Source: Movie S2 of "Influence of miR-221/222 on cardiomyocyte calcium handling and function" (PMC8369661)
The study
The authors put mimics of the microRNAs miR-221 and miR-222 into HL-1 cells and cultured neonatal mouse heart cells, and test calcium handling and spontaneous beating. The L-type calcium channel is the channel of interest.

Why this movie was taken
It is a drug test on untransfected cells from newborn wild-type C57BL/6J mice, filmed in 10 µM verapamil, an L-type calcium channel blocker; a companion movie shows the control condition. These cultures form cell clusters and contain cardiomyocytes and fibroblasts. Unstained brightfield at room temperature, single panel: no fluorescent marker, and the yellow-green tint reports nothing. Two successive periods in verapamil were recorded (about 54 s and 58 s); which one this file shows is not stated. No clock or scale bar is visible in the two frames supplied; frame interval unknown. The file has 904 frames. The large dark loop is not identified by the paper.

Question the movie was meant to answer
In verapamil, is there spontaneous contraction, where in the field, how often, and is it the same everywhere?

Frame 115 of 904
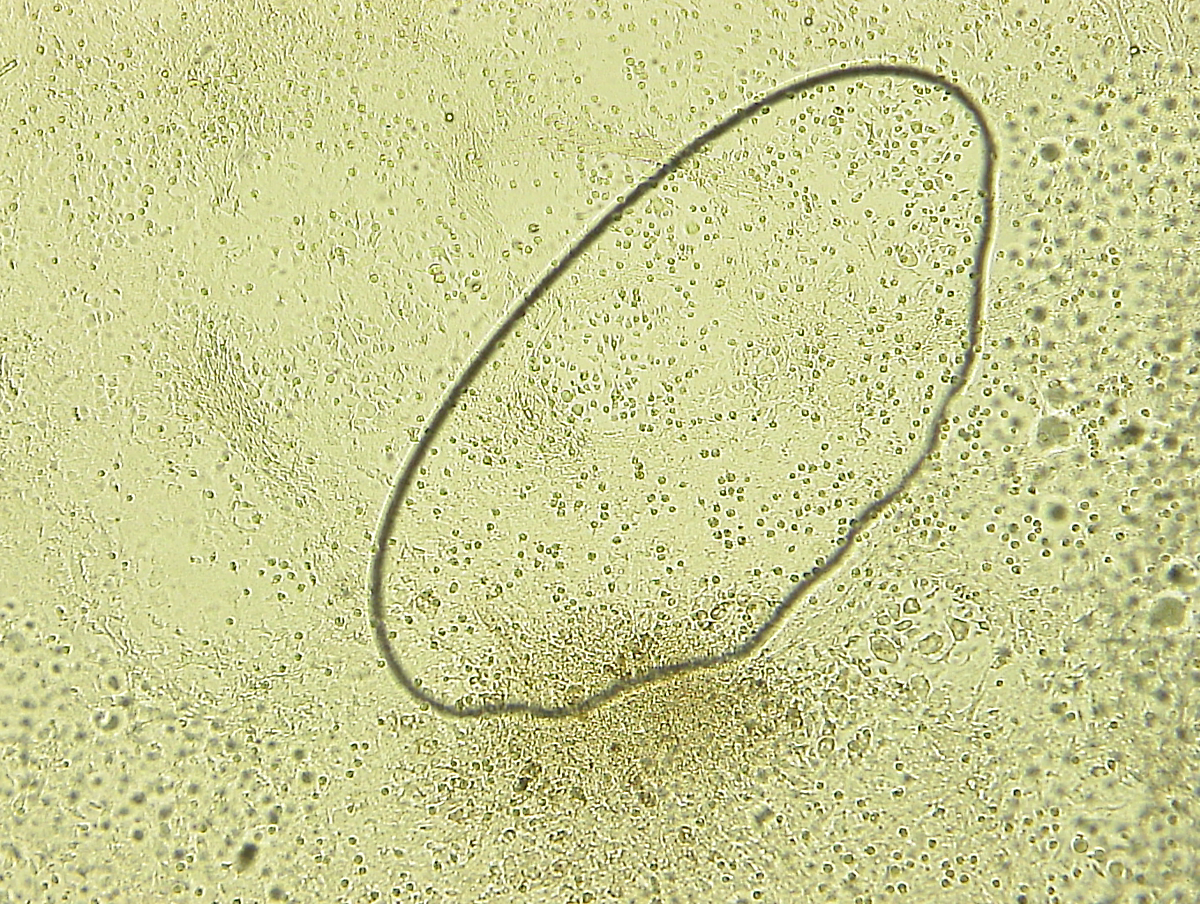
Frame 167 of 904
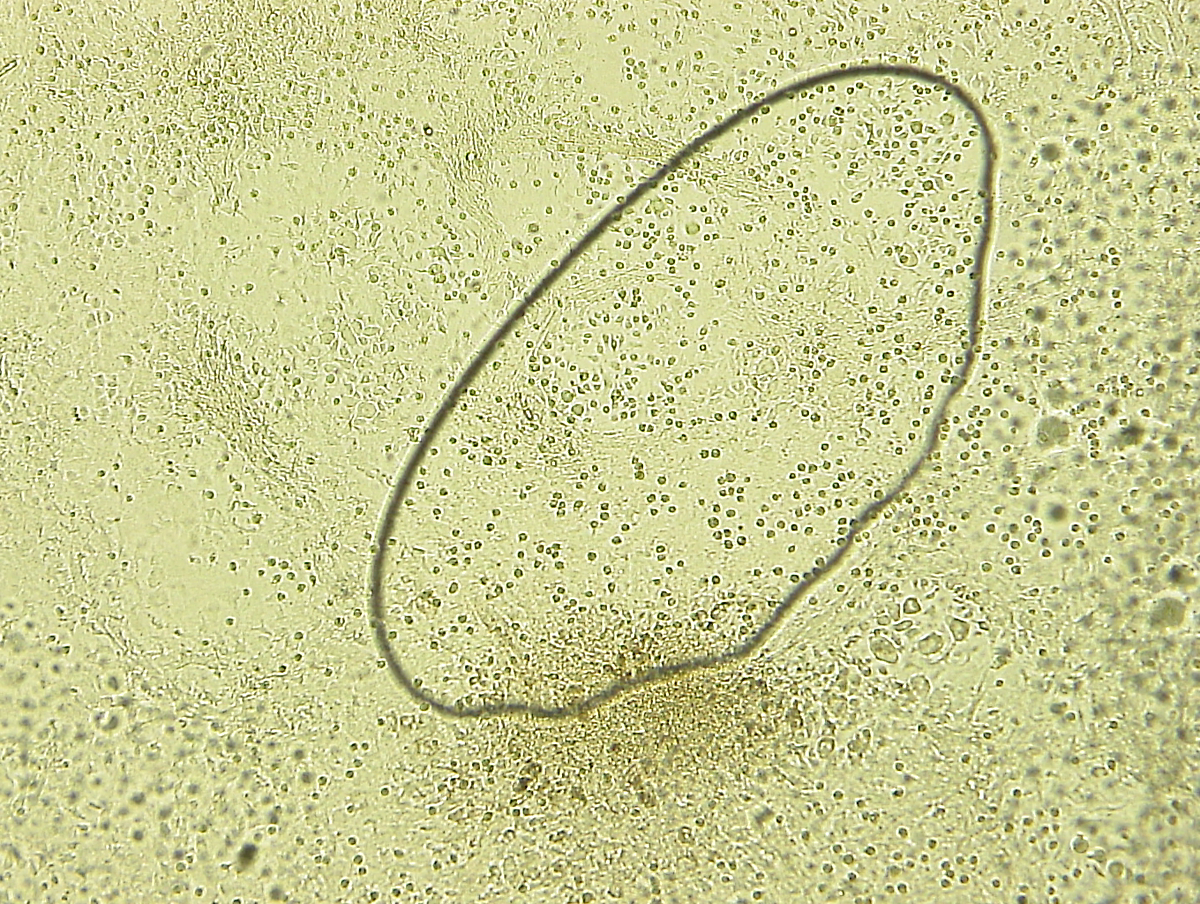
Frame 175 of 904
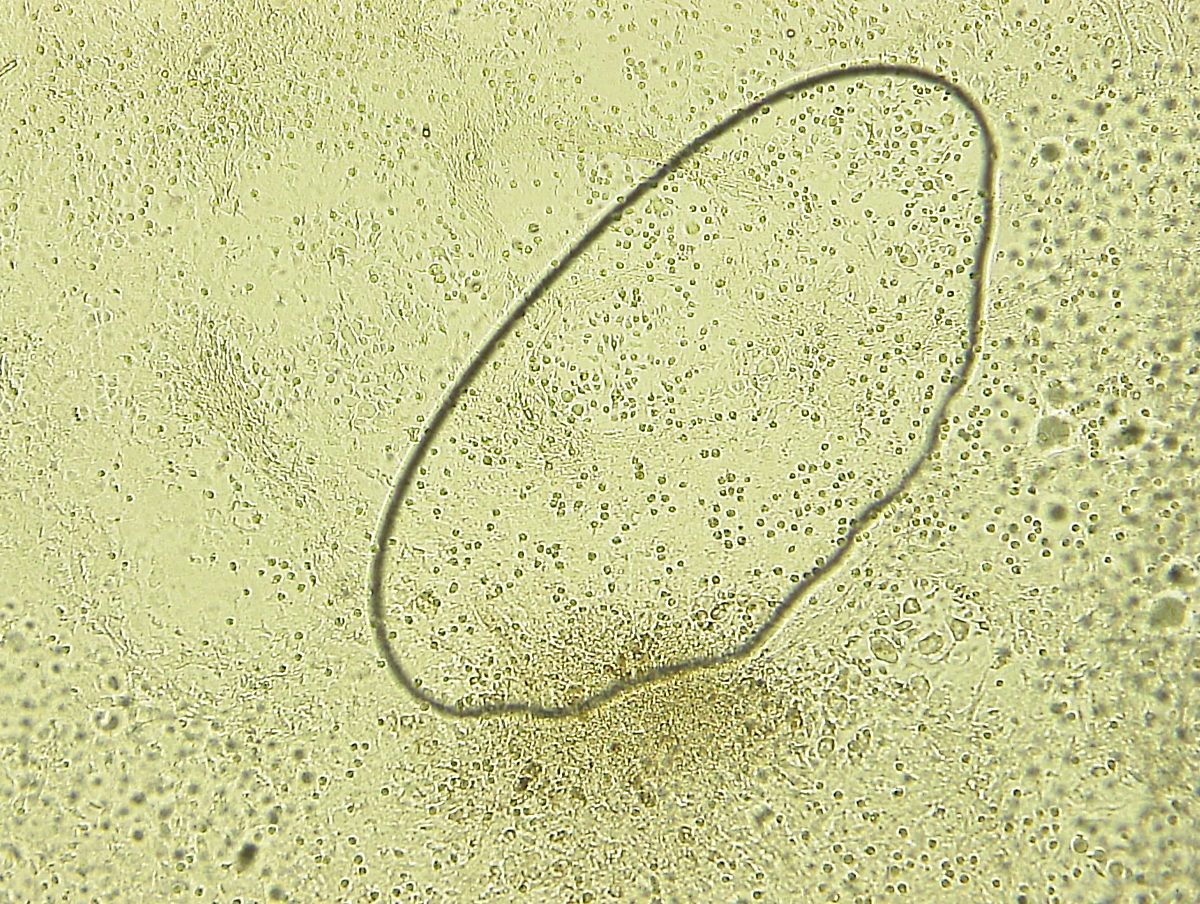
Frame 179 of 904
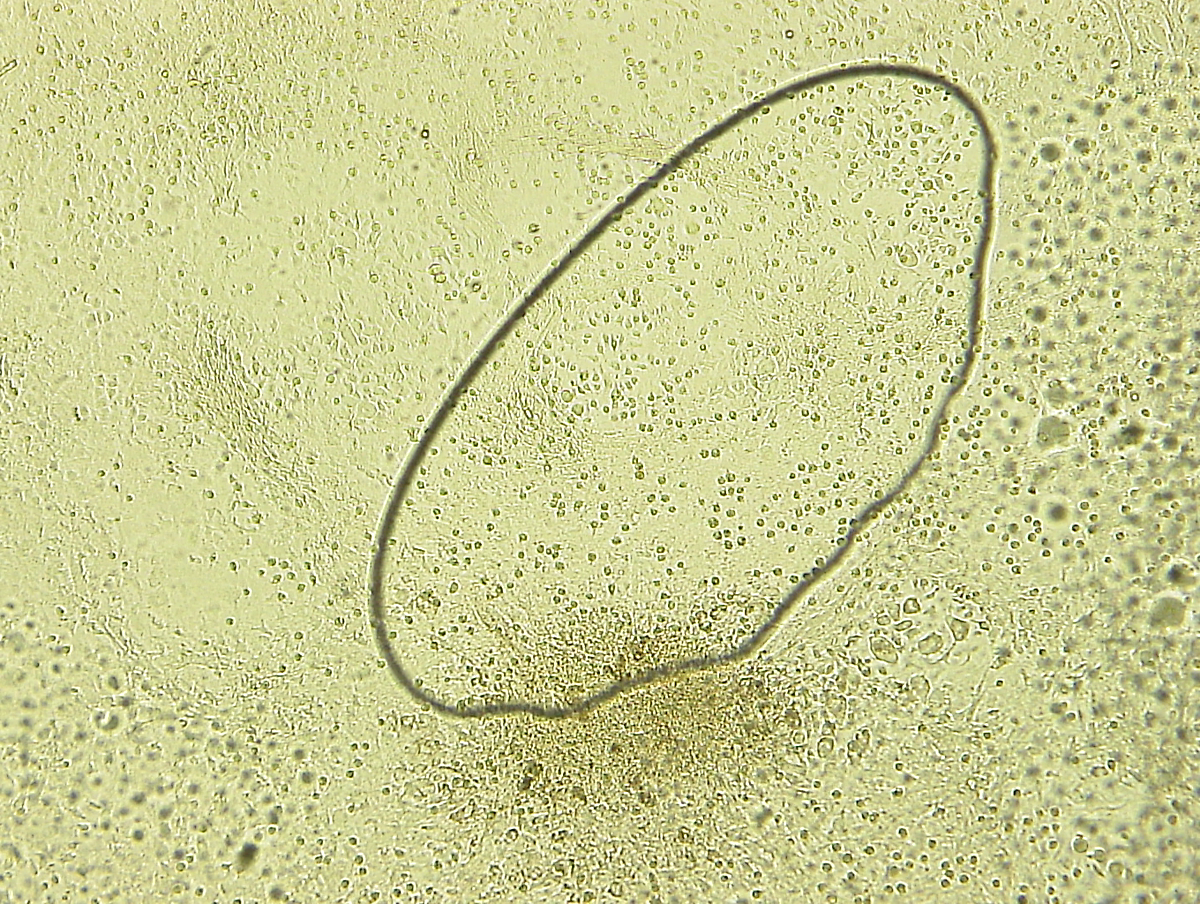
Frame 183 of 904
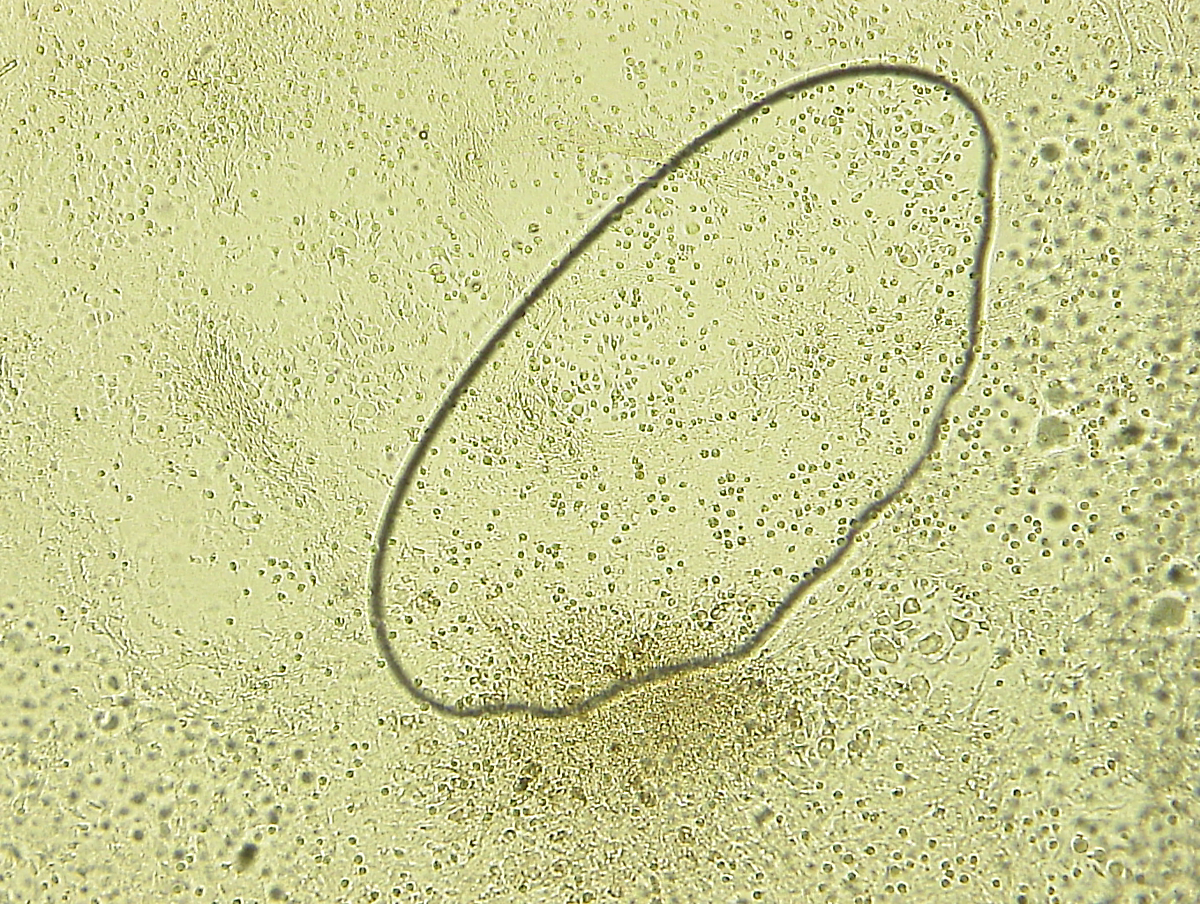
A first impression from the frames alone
Beats in verapamil are grouped into volleys with silent gaps, and late volleys start roughly every 2.5 to 3 s. Seen: runs of one to six twitches, about 0.4 to 0.6 s apart within many runs, are separated by rests of about 1 to 3 s. Times assume real-time playback of one stated period. The notes record a similar number of beats per distinct image in the control but about half the relative variation in interval. So the drug condition goes with a broken rhythm more than with fewer beats. Inference: use-dependent block that builds during a volley and lifts at rest could make a relaxation oscillator; intermittent exit block from a regular pacemaker, or cyclic calcium overload, could give the same grouping. If gaps are whole multiples of the within-volley interval, dropped beats from a steady pacemaker are favoured; if not, the pacemaker itself is stopping.

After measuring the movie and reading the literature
Heart cell cluster beats in bursts under verapamil
In a film with a calcium channel blocker, one large cluster of newborn mouse heart cells twitched in short fast bursts separated by still pauses of about one to three seconds, while in the drug-free film the same cluster gave mostly single, fairly even beats with an extra beat in about one cycle in three.

No recording of voltage or calcium, no second verapamil dish and no time-matched undrugged film exists here, so the cause is untested. What follows concerns one cluster.

The grouped rhythm is real. Counting all twitches, 22 of 23 groups in verapamil hold more than one (17 of 24 at stricter thresholds), against 12 of 36 in the same cluster without drug. Counting only near-full twitches the figures are 11 of 23 and 11 of 36, not clearly different. Runs of three or more separate the films better: 5-15 of 23-24 groups against 1 of 36. Interval CV is 0.79-0.91 against 0.41 and is high in both halves of the film. In the rests the tissue lies still, within 0.05-0.1 pixel against 1.5-2.5 in a beat, and the baseline lift seen after beats is nearly absent. The gaps are mechanically silent; electrical silence is unknown.

The first reader's spacing needs correction: twitches within a run are about 0.24-0.38 s apart on an inferred time base. The control is not free of grouping. Twitches last less than one image, so amplitudes are under-sampled.

The record is not stationary. Two neighbouring ROIs (7 and 9) start with the cluster and fade out, six other ROIs show no beats, rests lengthen, and no large twitch follows image 423. Developing drug effect is an inference; which verapamil period was deposited is not stated.

I favour a slowed primary rhythm whose control-type extra beats become runs. Rests do not depend on the preceding run, so runs appear to reset the rhythm, as extra beats do in control. Small followers after 16 of 36 large beats, against 0 of 47 in control, fit re-excitation or after-contractions equally well. The first reader's exit-block test is ambiguous: rests favour multiples of 2.5 images, but this disappears when the commonest values are dropped. Use-dependent cycling has no support, with weak power.

The source text says verapamil blocks contractions, and its supplement treats beating activity by cluster size; I found no volleys described. The Figure S1 graph could not be opened. Bursts with pauses are known in neonatal rat monolayers (PMC4452796). What remains is a modest new case, in one cluster, of a known behaviour.

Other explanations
1. Exit block from a steady fast pacemaker (about 20%). For: rests favour multiples of 2.5 images (cosine 0.64, p<0.001 low threshold; 0.52 and 0.49, p about 0.004 and 0.01 at stricter ones); control does not (p about 0.87-0.9). Against: without the 15-image rests p is 0.04-0.1; without 10s and 15s p is 0.39-0.9; at thresholds 2-5 the second half alone prefers a period of 2.92-2.96. n = 22-23 rests; period scanned after seeing the data. Resetting by run length also fits this model, so it does not separate the two.
2. Triggered after-contractions from cyclic calcium load (about 15%). For: small followers 16/36 against 0/47, 6-16% of a beat, after beats of both frame parities; they fit a small displacement better than a ghost of the beat in most pairs, though one (264/261) fits the beat better and 325/329 fits weakly (0.39). Against: small twitches are not significantly concentrated at volley ends (36% against 29% expected, p 0.25); L-type block should lower calcium load (established knowledge). The two films are encoded differently, a residual worry.
3. Use-dependent block as relaxation oscillator (about 8%). No relation of run length to preceding rest (rho -0.03, p 0.88; detrended -0.32, p 0.14). Weak power, so not excluded.
4. Sampling or codec artefact making false gaps (about 4%). Against: four consecutive large twitches at images 151-158, still rests of 10+ images, uniform counts modulo 5 (13, 12, 15, 16, 13).
Remainder (about 8%): time, buffer change or jolt, rather than verapamil.

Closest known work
Nearest opened: PMC4452796 (passages), neonatal rat cardiomyocyte monolayers with "occasional pauses between bursts of faster beats" on one PDMS substrate; its introduction links bursts with spiral waves starting and ending. Same: bursts and pauses in neonatal heart culture. Differs: rat, substrate, no verapamil. Left as new: the change from mostly single beats to runs in one mouse cluster filmed without and with verapamil.
PMC8997967 (opened, passages): nifedipine slows firing mouse sinoatrial cells and stops ISO-triggered firing in dormant ones; no volleys in the passages read.
PMC21500 (Bub et al. 1998, bursting calcium rotors): not in the open collection; title only, probably the closest in kind.
PMC4722014 (abstract only): clinical exit block with grouped beats.
Searches for verapamil with bursts or dropped beats in culture gave no direct match; the search covers titles and abstracts only.

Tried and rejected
- Hidden regular mechanical twitches in the gaps: rejected; electrical activity untested.
- Grouping contrast with near-full twitches only: 11/23 against 11/36, p 0.27, not shown at that threshold.
- Run length against rest: no relation, raw or detrended.
- Waning at volley ends: not shown, p 0.25.
- Quantised gaps: significant overall, not robust.
- Codec ghosts: not favoured, not fully excluded.
- Camera-locked visibility: not seen.
- Slow drift as the cause of high CV: rejected, each half is as variable.
- Images 83-86: whole-field jolt, excluded.

